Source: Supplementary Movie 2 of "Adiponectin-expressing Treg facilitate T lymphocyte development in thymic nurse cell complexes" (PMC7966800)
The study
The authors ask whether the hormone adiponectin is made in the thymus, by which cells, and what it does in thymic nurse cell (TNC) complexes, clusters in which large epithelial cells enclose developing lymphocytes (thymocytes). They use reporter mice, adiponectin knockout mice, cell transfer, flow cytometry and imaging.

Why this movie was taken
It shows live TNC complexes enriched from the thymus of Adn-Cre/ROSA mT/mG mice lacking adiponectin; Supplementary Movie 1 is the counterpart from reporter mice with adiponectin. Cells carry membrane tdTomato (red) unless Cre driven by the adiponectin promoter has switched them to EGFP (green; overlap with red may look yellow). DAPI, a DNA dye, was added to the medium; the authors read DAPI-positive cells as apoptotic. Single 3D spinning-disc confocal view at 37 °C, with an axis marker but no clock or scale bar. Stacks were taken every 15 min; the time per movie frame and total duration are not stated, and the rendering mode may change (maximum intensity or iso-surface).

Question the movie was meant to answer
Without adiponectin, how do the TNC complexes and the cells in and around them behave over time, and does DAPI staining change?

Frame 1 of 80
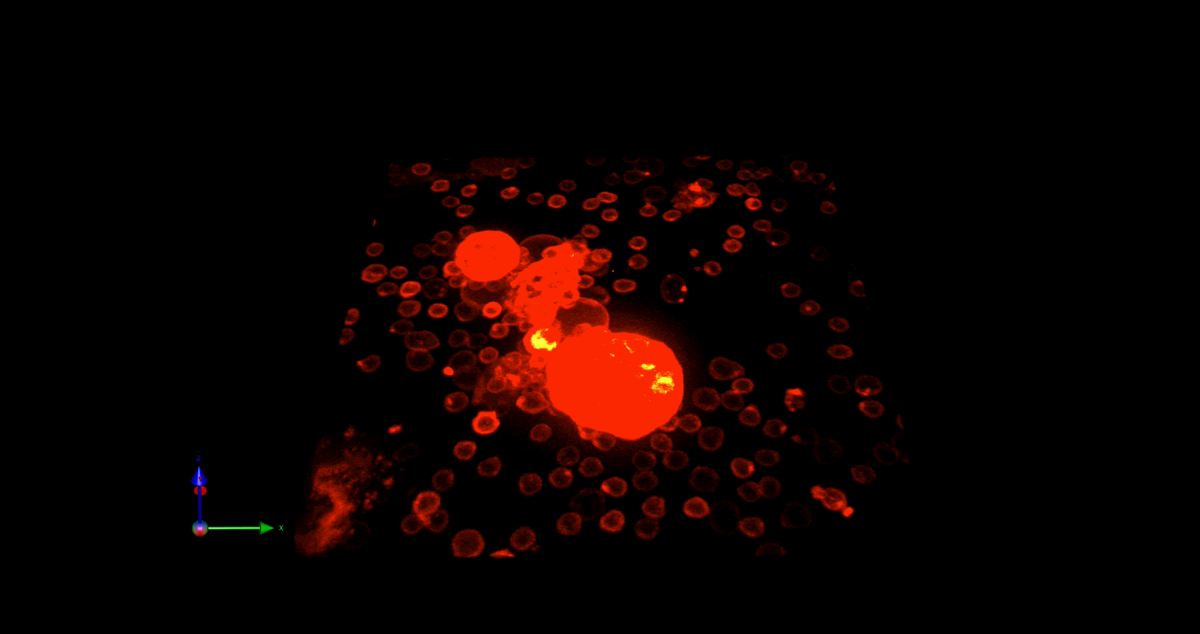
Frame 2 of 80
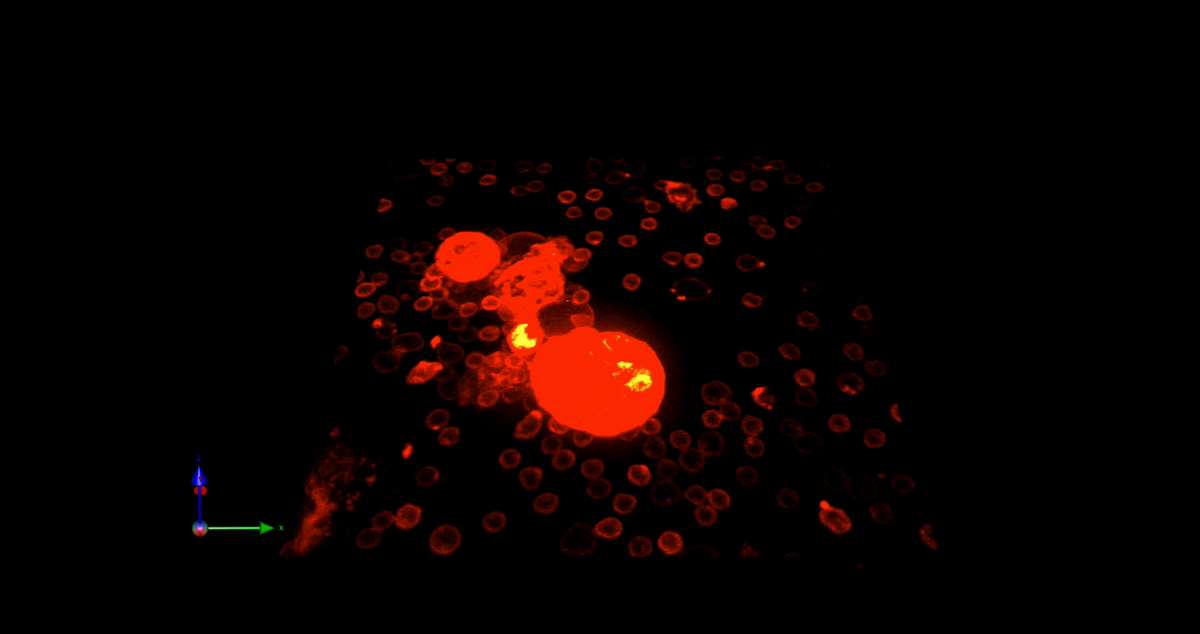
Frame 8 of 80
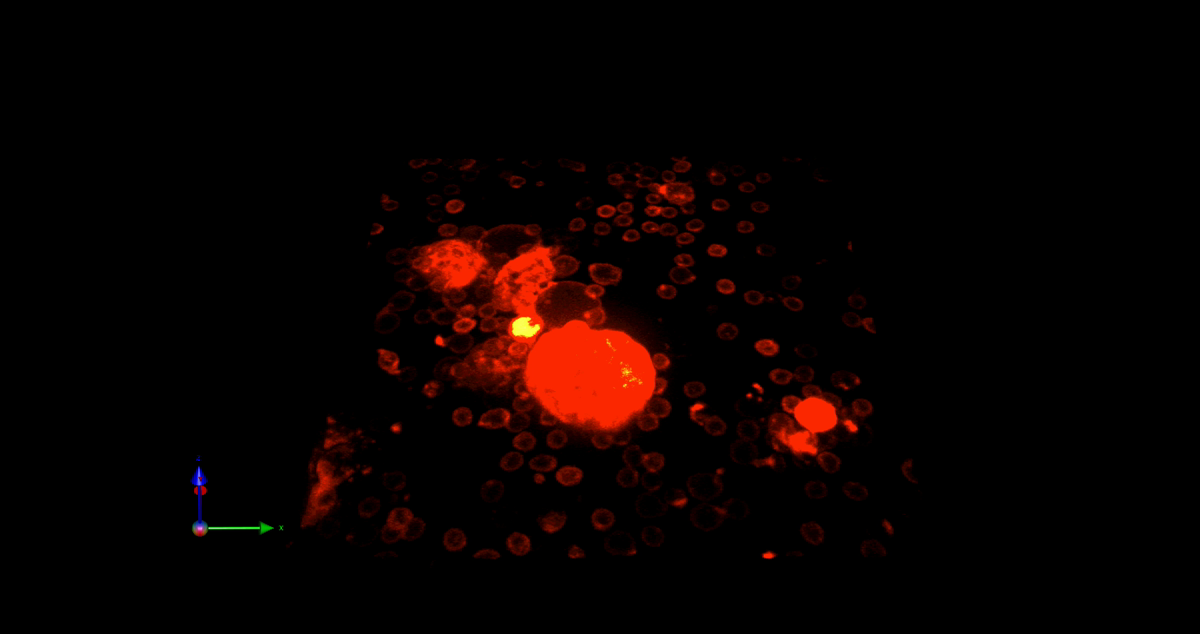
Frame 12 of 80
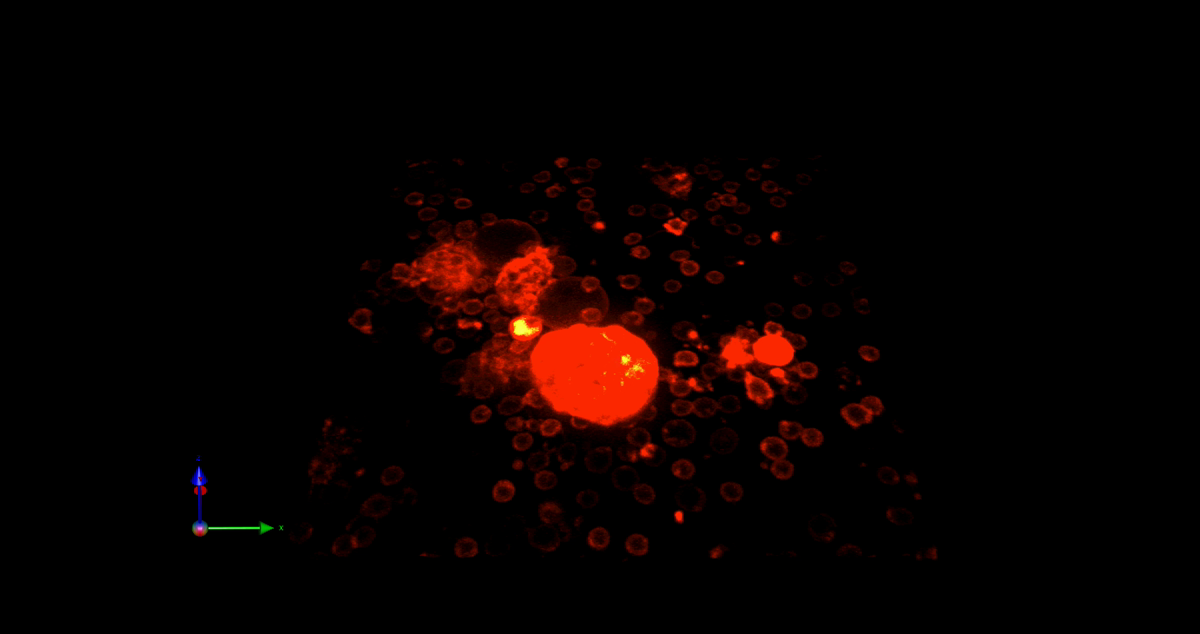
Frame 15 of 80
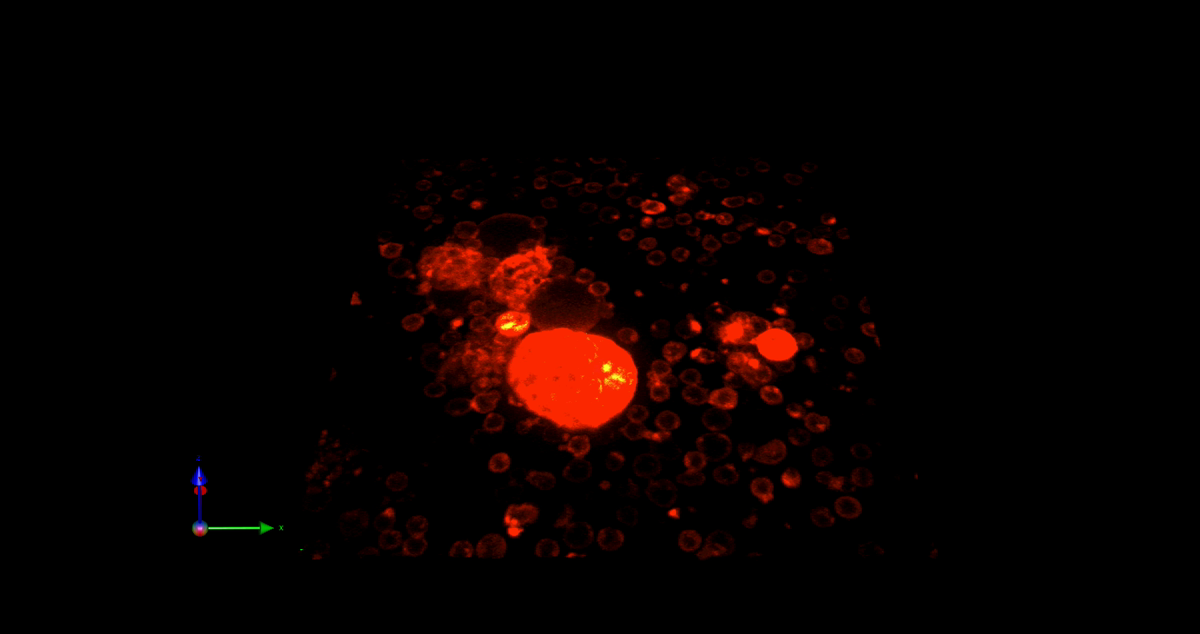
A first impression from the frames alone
Free cells shift from even tdTomato membrane rings to caps and compact spots. In frames 1-5 most free cells are thin, even rings. From about frames 16-25, and strongly by frames 46-80, many carry tdTomato in one thick cap or bright spot, often beside a faint remaining ring. The large bodies do not brighten, so a general gain change is unlikely. Possible causes are polarisation with a uropod, membrane internalisation, early DAPI-negative death, or uptake of tdTomato-rich epithelial membrane by thymocytes (trogocytosis). Trogocytosis cannot be recognised here because donor and recipient carry the same label. My notes found a similar trend in the adiponectin-positive counterpart, so it probably reflects culture or the thymocyte programme, not hormone loss.

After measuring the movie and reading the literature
Some free thymocytes become patchy during long culture
In one movie, the share of loose immune cells whose red membrane label is gathered on one side rose from about 9% to 22% of the cells measured, with no rise in the label per cell; the cause was not shown, though slow deterioration in culture is the likeliest.

What fails comes first. No individual cell was reliably followed from ring to cap, because cells move too far between frames. The proposed link between caps and death was tested in Movie 1 and not found: with matched criteria 23% of 86 DAPI-positive and 20% of 280 DAPI-negative bodies were capped, against 28% at random positions. An earlier positive comparison came from unequal selection. The cause is therefore untested.

What is seen is a change in the population. Free thymocytes begin as thin, even red rings; later many show half-moon caps, internal spots or small bright bodies. Strongly uneven perimeters were found in 30 of 341 cell instances in frames 1-10 and 159 of 734 in frames 40-60, so about four fifths of late cells do not qualify. The rise holds in isolated cells (19 of 190 to 68 of 371) and in cells of early size (25 of 260 to 106 of 371). It is a change in a minority: the continuous index hardly moves.

Two artefacts were tested. Rescaling and clipping early frames gave at most 13.5%. Overlaying early frames to exceed late crowding gave 8-12%, or 15-16% in large cells. The first reader's own argument against a gain change is invalid, since the large bodies are saturated.

Displayed red per cell did not change, and late capped cells carry no more than even ones, while the wall opposite the cap is dim. This suggests rearranged rather than added label and makes uptake of epithelial membrane unlikely, with the caution that these are projected values.

The adiponectin-positive movie shows a weaker, noisier rise (11.0% of 228 to 27.6% of 76), without more fixed-threshold spots or marked shrinkage. It does not support an effect of hormone loss and cannot exclude one.

Culture ageing is my leading guess, at about 40%: cells shrink and small bright bodies build up, and one Movie 1 cell has a crescent opposite a stained nucleus. Polarisation follows at 28%; capped cells keep full size, but are not elongated, and an acylated probe stays around the whole surface of polarised T cells. Replacement by another population is not excluded.

The paper's relevant figures and supplementary legends do not describe it. Surface capping of lymphocytes is known; what is left is an unremarked, unexplained instance.

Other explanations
1. Polarisation with a uropod, about 28%. Seen for: capped cells keep a full-sized outline; a cap appears to change position on one presumed cell, frames 46-50; T lymphoblasts form rear caps of flotillin and PSGL-1 (PMC3131241). Against: capped cells are not more elongated (eccentricity 0.66 vs 0.70); an acylated probe, Fyn(10)-CFP, stays all round polarised T cells (PMC2965768), while here the opposite wall is about a third as bright. tdTomato has another anchor, so not decisive. Needs cap position against direction of travel; not testable at this frame interval.
2. Replacement by another cell population or fragments, no change within cells, about 12%. For: tracking near chance. Against: rise also in size-matched cells. Not excluded.
3. Membrane internalisation, about 13%. For: mottled cells, inner-to-wall ratio 0.44 to about 0.8. Against: shrinkage and projection raise this ratio too. Needs optical sections.
4. Trogocytosis, about 3%. For: capped fraction 26% near complexes vs 16% far, where glow and crowding are also greatest. Against: no more label per capped cell.
5. Crowding or projection alone, about 3%: overlay control 8-12% overall, 15-16% in large cells, against 22% and 29-34%.
6. Display or gain alone, about 1%.

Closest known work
Nearest opened: PMC3131241 (passages): T lymphoblasts form stable flotillin/PSGL-1 caps in uropods, 18% polarised before chemokine and 61% after 15 min. Same: surface caps on T-lineage cells. Differs: raft-associated proteins, chemokine, minutes.
PMC2965768 (opened, passages): Gag goes to the uropod, Fyn(10)-CFP stays all round the membrane. Same: a general membrane probe in T cells. Differs: that probe does not cap.
PMC3660248 (opened, passages): thymocyte caspase activation from 2 h, asynchronous death to 12 h after peptide. Same: cell type, hours. Differs: no membrane-reporter caps.
PMC4811443 (opened, passages): protein transfer from thymocytes to epithelium, opposite to the proposed trogocytosis.
PMC2276094, PMC3619129, PMC5732150: abstract openings only.
Left as new: only the description of mT/mG tdTomato becoming uneven on a minority of free thymocytes over a long culture; no paper found describes it, in a limited search.

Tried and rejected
Centroid-offset measure: weak, 2% to 7-11%. Tracking: 9 tracks of 5 or more frames, no clear ring-to-cap change; one large cell followed by eye in frames 10-33 seems to gain patches intermittently, identity inferred. DAPI-cap link: 55% vs 21% at first, but from unequal selection; gone when matched. Crowding as the main cause: rejected by overlay and size-matched counts, correcting my earlier view that crowding contributes much. Shared direction of caps: none (R 0.1-0.3). Near-identical consecutive frames: none flagged. Genotype comparison: not possible with one movie each. Searches 19-22, 25, 26, 28, 33, 34, 38: no direct precedent, several mostly irrelevant.

